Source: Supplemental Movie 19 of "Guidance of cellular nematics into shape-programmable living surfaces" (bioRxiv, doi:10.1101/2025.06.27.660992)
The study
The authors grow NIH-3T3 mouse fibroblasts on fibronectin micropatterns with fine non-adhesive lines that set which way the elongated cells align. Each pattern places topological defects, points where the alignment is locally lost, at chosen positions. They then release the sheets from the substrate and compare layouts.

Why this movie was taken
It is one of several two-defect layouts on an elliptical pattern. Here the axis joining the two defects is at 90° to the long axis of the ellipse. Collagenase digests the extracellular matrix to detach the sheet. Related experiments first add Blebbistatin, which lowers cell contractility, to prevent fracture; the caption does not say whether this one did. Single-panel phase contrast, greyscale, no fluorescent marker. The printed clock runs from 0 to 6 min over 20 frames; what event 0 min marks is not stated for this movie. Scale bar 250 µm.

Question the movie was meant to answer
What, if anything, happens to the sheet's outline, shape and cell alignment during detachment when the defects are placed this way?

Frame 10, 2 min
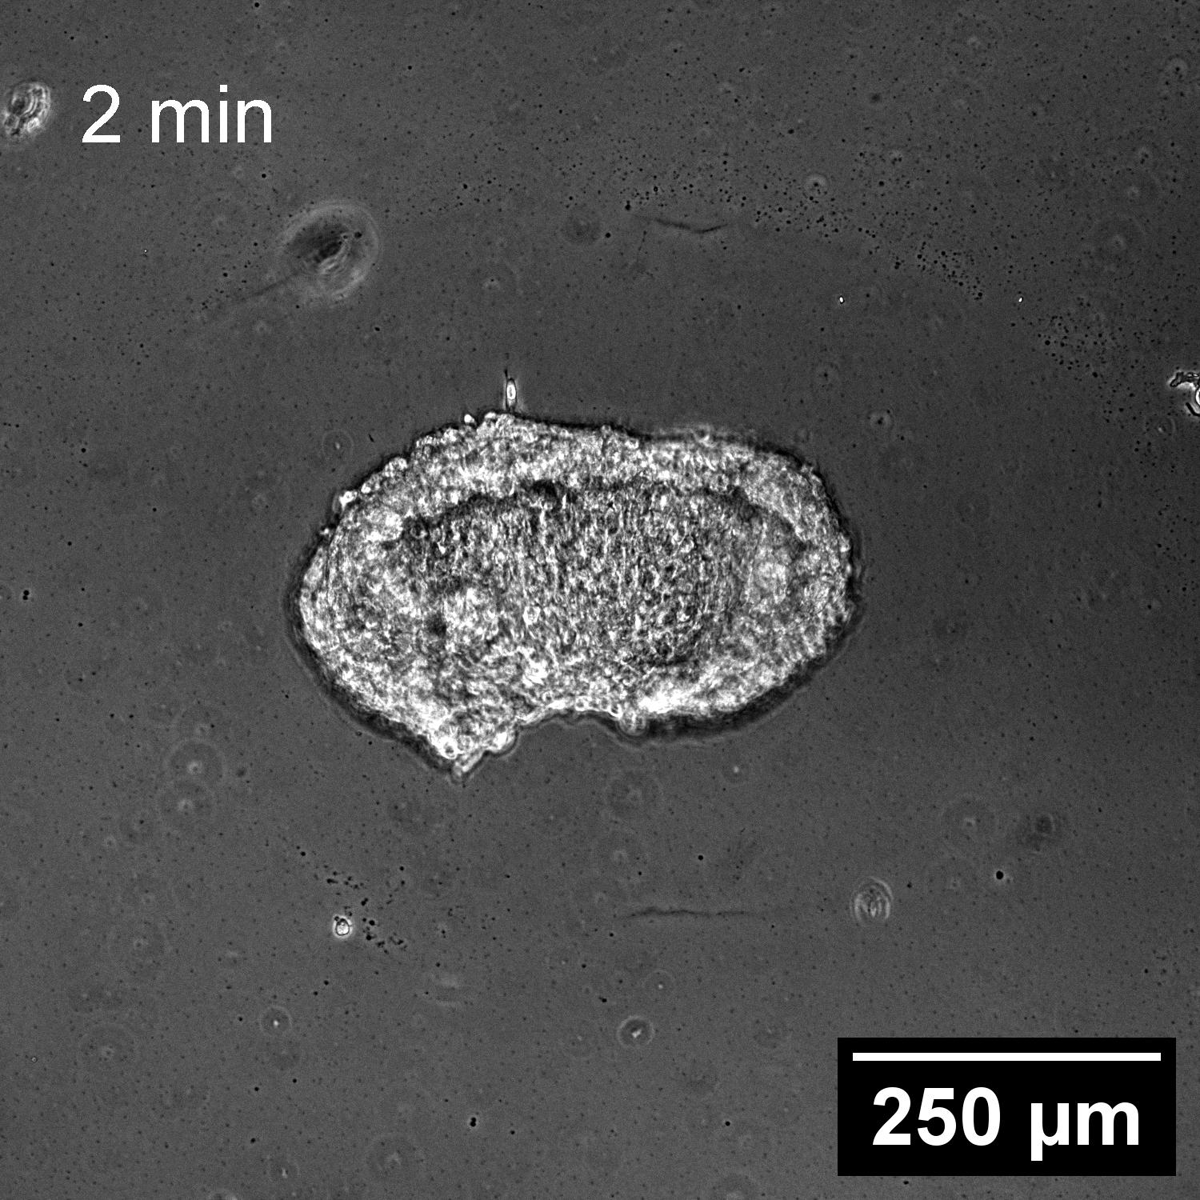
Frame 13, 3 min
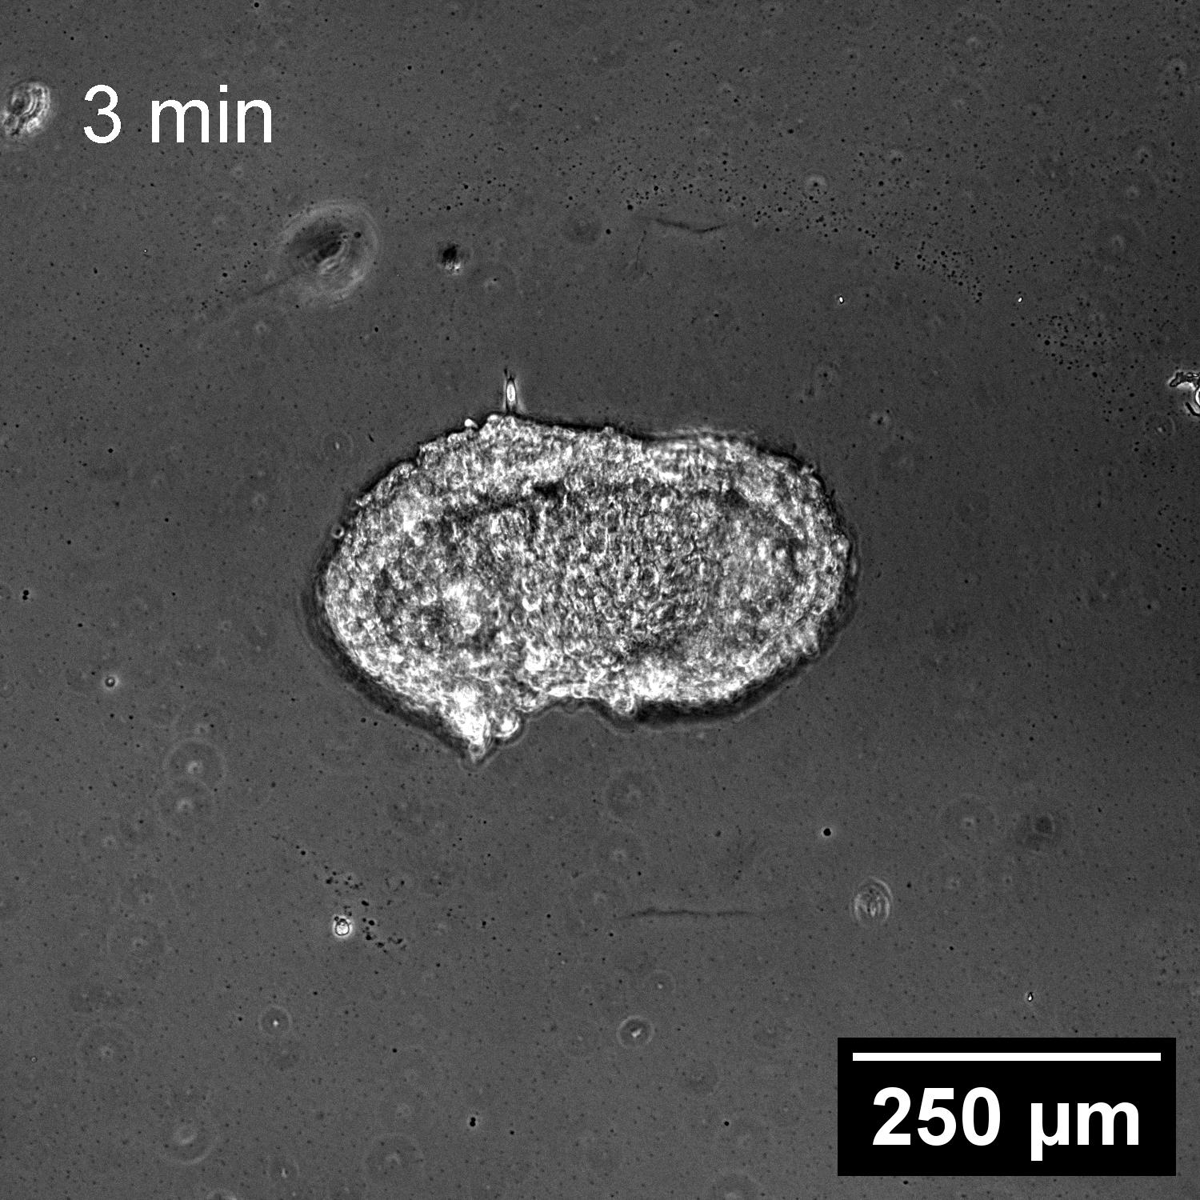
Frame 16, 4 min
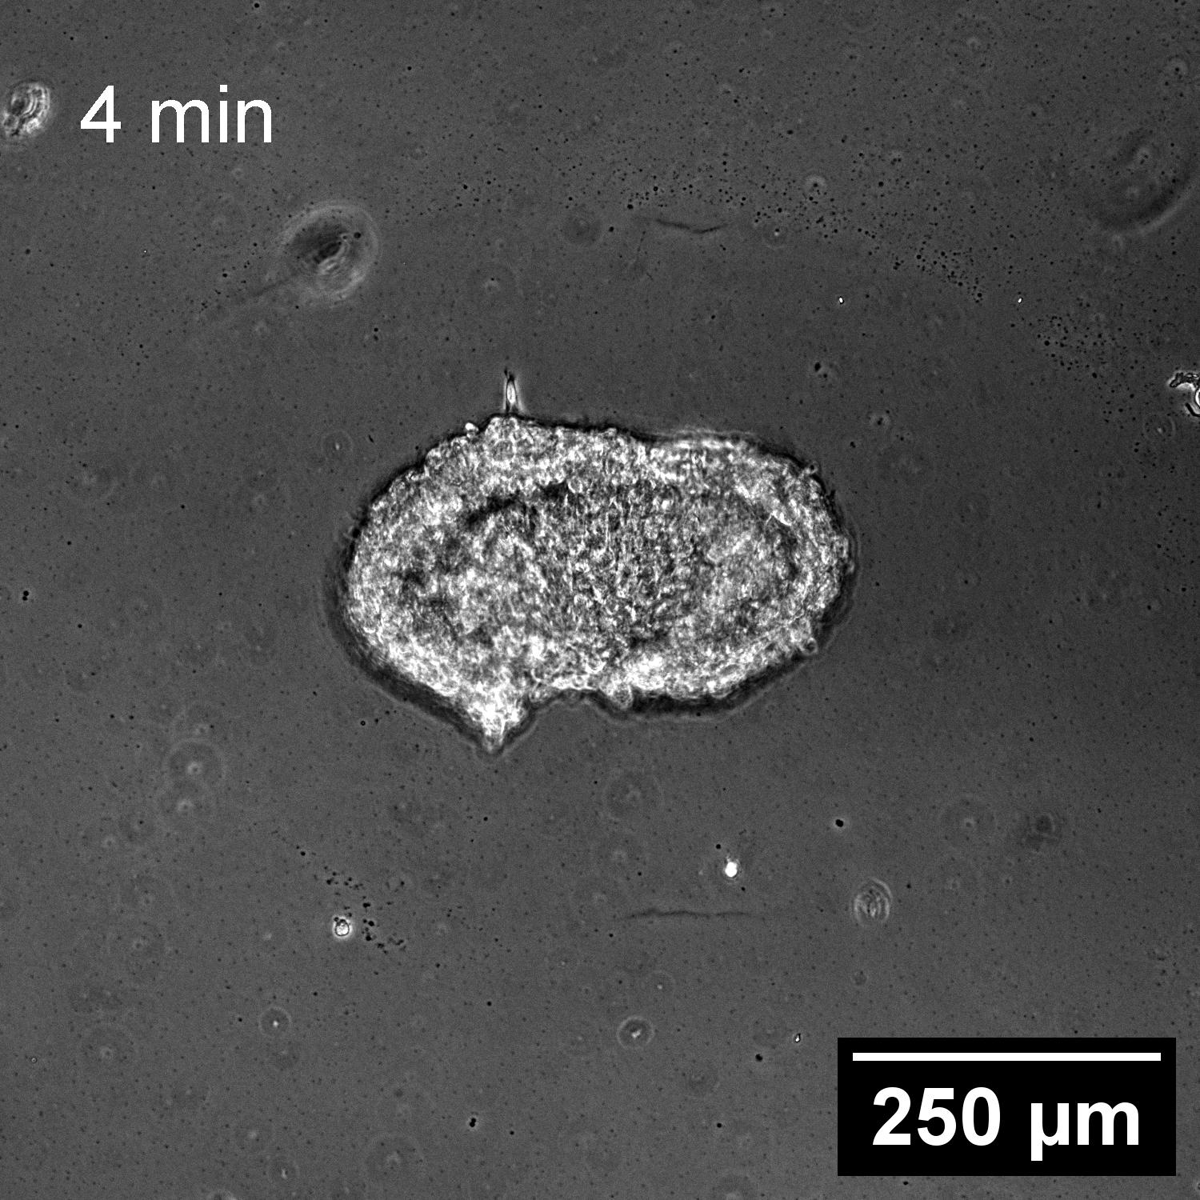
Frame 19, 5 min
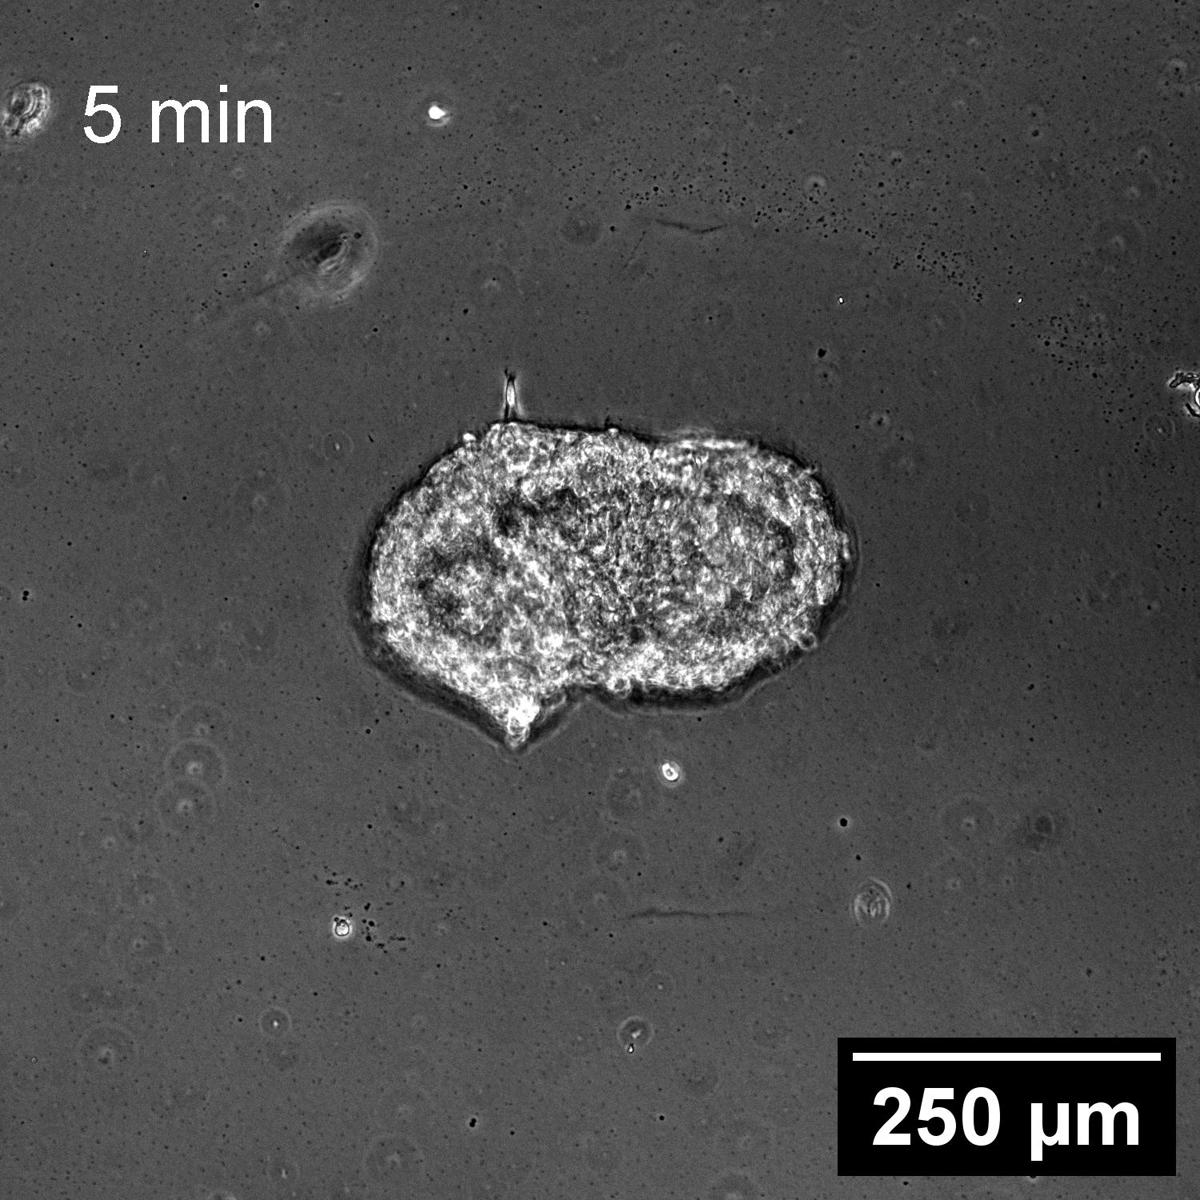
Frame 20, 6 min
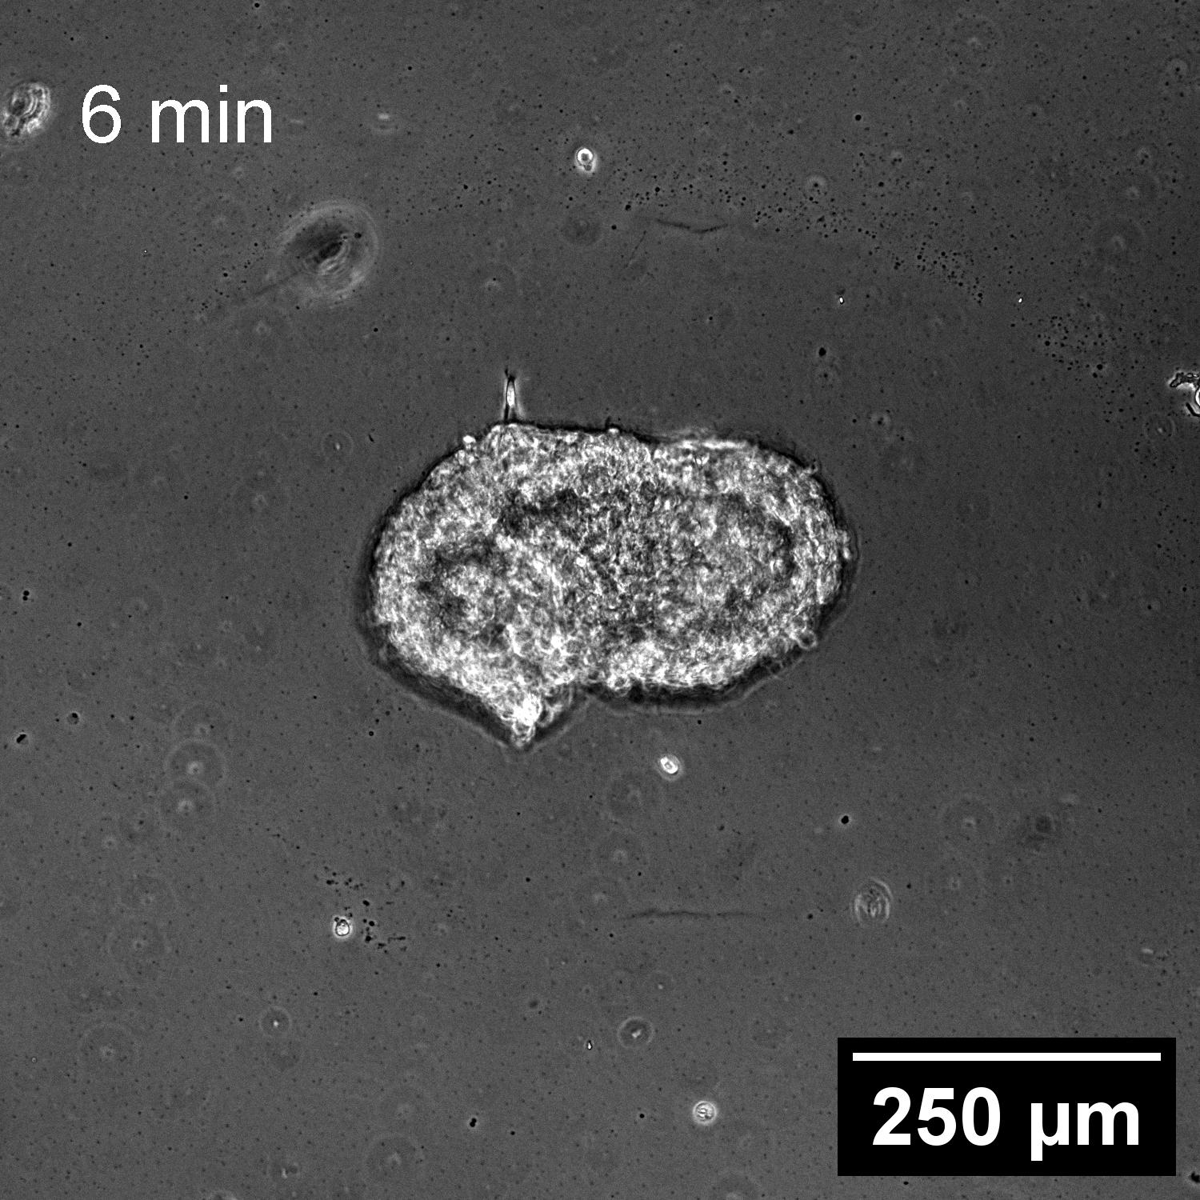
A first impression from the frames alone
Late shortening is confined to one side of a single anchored cell, and the still point of the contraction shifts. Seen: early on both ends retreat. From frame 10 the right end and the upper margin under the anchored spindle cell stay nearly fixed, while the left end and lower-left corner keep moving in. Inference: treating the retreat of the two ends up to frame 10 as uniform scaling puts the still point near the anchored cell; later only tissue on its left shortens. A point tether could divide the sheet into a part that has stopped and a part still contracting, so adhesion history rather than defect layout would set the final asymmetry. Alternatives are residual adhesion at the right end, or the initially misaligned patches giving the halves different contractility.

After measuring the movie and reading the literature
Late one-sided retreat, not ruled by one cell
After most of the contraction is over, one end of this detaching fibroblast sheet keeps folding inward while the other end sits still, but the moving region crosses the position of the single tethered cell and three of four sheets in another movie behave similarly, so one anchoring cell is an unlikely cause; the actual cause is untested.

What could not be tested comes first: no adhesion marker, height image, cut or replicate of this layout exists, and my one proxy for lift-off, the margin halo, gave no correlation. The cause is therefore inferred.

Seen in one sheet: between frames 10 and 20 the left end advances 78 px (64 µm) and the right end 5 px (4 µm), without stage drift. The upper margin from the tethered cell rightwards holds to about 3 px. The still point of texture motion moves from x=538 to x=688, about 122 µm to the right.

The role given to one cell is not supported. The still region is broad, about 310 px of upper margin plus the right end and centre-right interior. The moving border is not at the cell: texture at x=530-560, right of the cell at x=510, is almost still at frames 10-13 and moving at 16-20. The cell does not shift sideways. Shortening is one-sided only along the long axis; across the short axis all three zones shorten at similar rates, and the lower right margin still rises.

Other movies: by a fixed rule (after 85, 90 or 92.8% of area loss) one end retreats at least 3.5 times more than the other in 3 of 4 sheets of S21, with different spontaneous defect layouts; the bottom-left one is small in size. The fourth sheet is 2-3:1 and then reverses. Texture agrees: over the 12 steps after 85% loss the moving third travels 1.0-3.4 px per two frames and the opposite third 0.2-0.3. S15 is about 2:1. S17 retreats equally but ends at 2 min, and S13 translates. So 1 of 4 experimental movies repeats it clearly.

The leading explanation, about even odds, is sequential release with patchy residual contact, the last free lobe folding in. Fibres and a cell releasing on the upper left fit this. Against it are the halo result, the moving lower right margin and the fourth S21 sheet. A right half that has simply finished contracting (28%) or unequal contractility from misaligned patches (12%) remain open.

Fig. 5G prints this sheet but neither plots nor discusses sidedness; Figs S8 and S9 do not show it, and the model assumes uniform drag. Pinned cells stalling the peeling of aligned fibroblast sheets are already reported in PMC13274700. What is left is a modest new case, and a caution that one sheet's left-right asymmetry need not be programmed by defects.

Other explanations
1. Single-cell point tether divides the sheet (reader): about 8%. FOR: the cell is fixed to <1 px in x and 4 px in y over frames 10-20 and its margin is tented. AGAINST: a point at the top is unlikely to hold about 310 px of margin and the far right end; no sideways shift under load; motion crosses its column; one-sided retreat in S21's top-right sheet where I saw no such spindle cell at the border. May still be one local anchor. Decisive test, cutting it, not possible here.
2. Right half has reached its compact or buckled state and rests on the dish, the left fold lagging: about 28%. FOR: right rim stops smoothly by frame 10. AGAINST: y-shortening continues on the right.
3. Misaligned patch or defect geometry gives the halves different contractility: about 12%. FOR: a misaligned lower-right patch at frame 1; a tilted lower defect in Fig. 5G; S21 sheets have asymmetric defects. AGAINST: the right end was faster early. Not excluded from one sheet.
4. Drift or focus artefact: about 2%; background static.

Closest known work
PMC13274700 (Actuation of Cell Layers in Three Dimensions, Adv Mater 2026; opened in passages). Same: aligned fibroblast sheets contracting on detachment; peeling stalls where cells are pinned (its Fig. S2, not viewed), and the anchored cell was cut. Differs: scalpel release of millimetre sheets on ridged PDMS, not collagenase on two-defect ellipses. Left as new: the measured one-sided late retreat and the 122 µm shift of the still point in one sheet. PMC8222397 (search opening only): pinning breaks symmetry of retracting polymer films.

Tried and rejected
Margin halo as lift-off measure: global-background version confounded by uneven illumination; local-background version gave no correlation. Lagrangian tracking through the left fold: correlation too low. My first S21 count of 4 of 4 sheets used windows chosen per sheet; a fixed area-loss rule reduced it to 3 of 4, with bottom-left small (7-23 px against 2-3). Column area left/right of x=510 not used as strain, tissue crosses the line. Late S13 and S15 outlines are affected by debris.

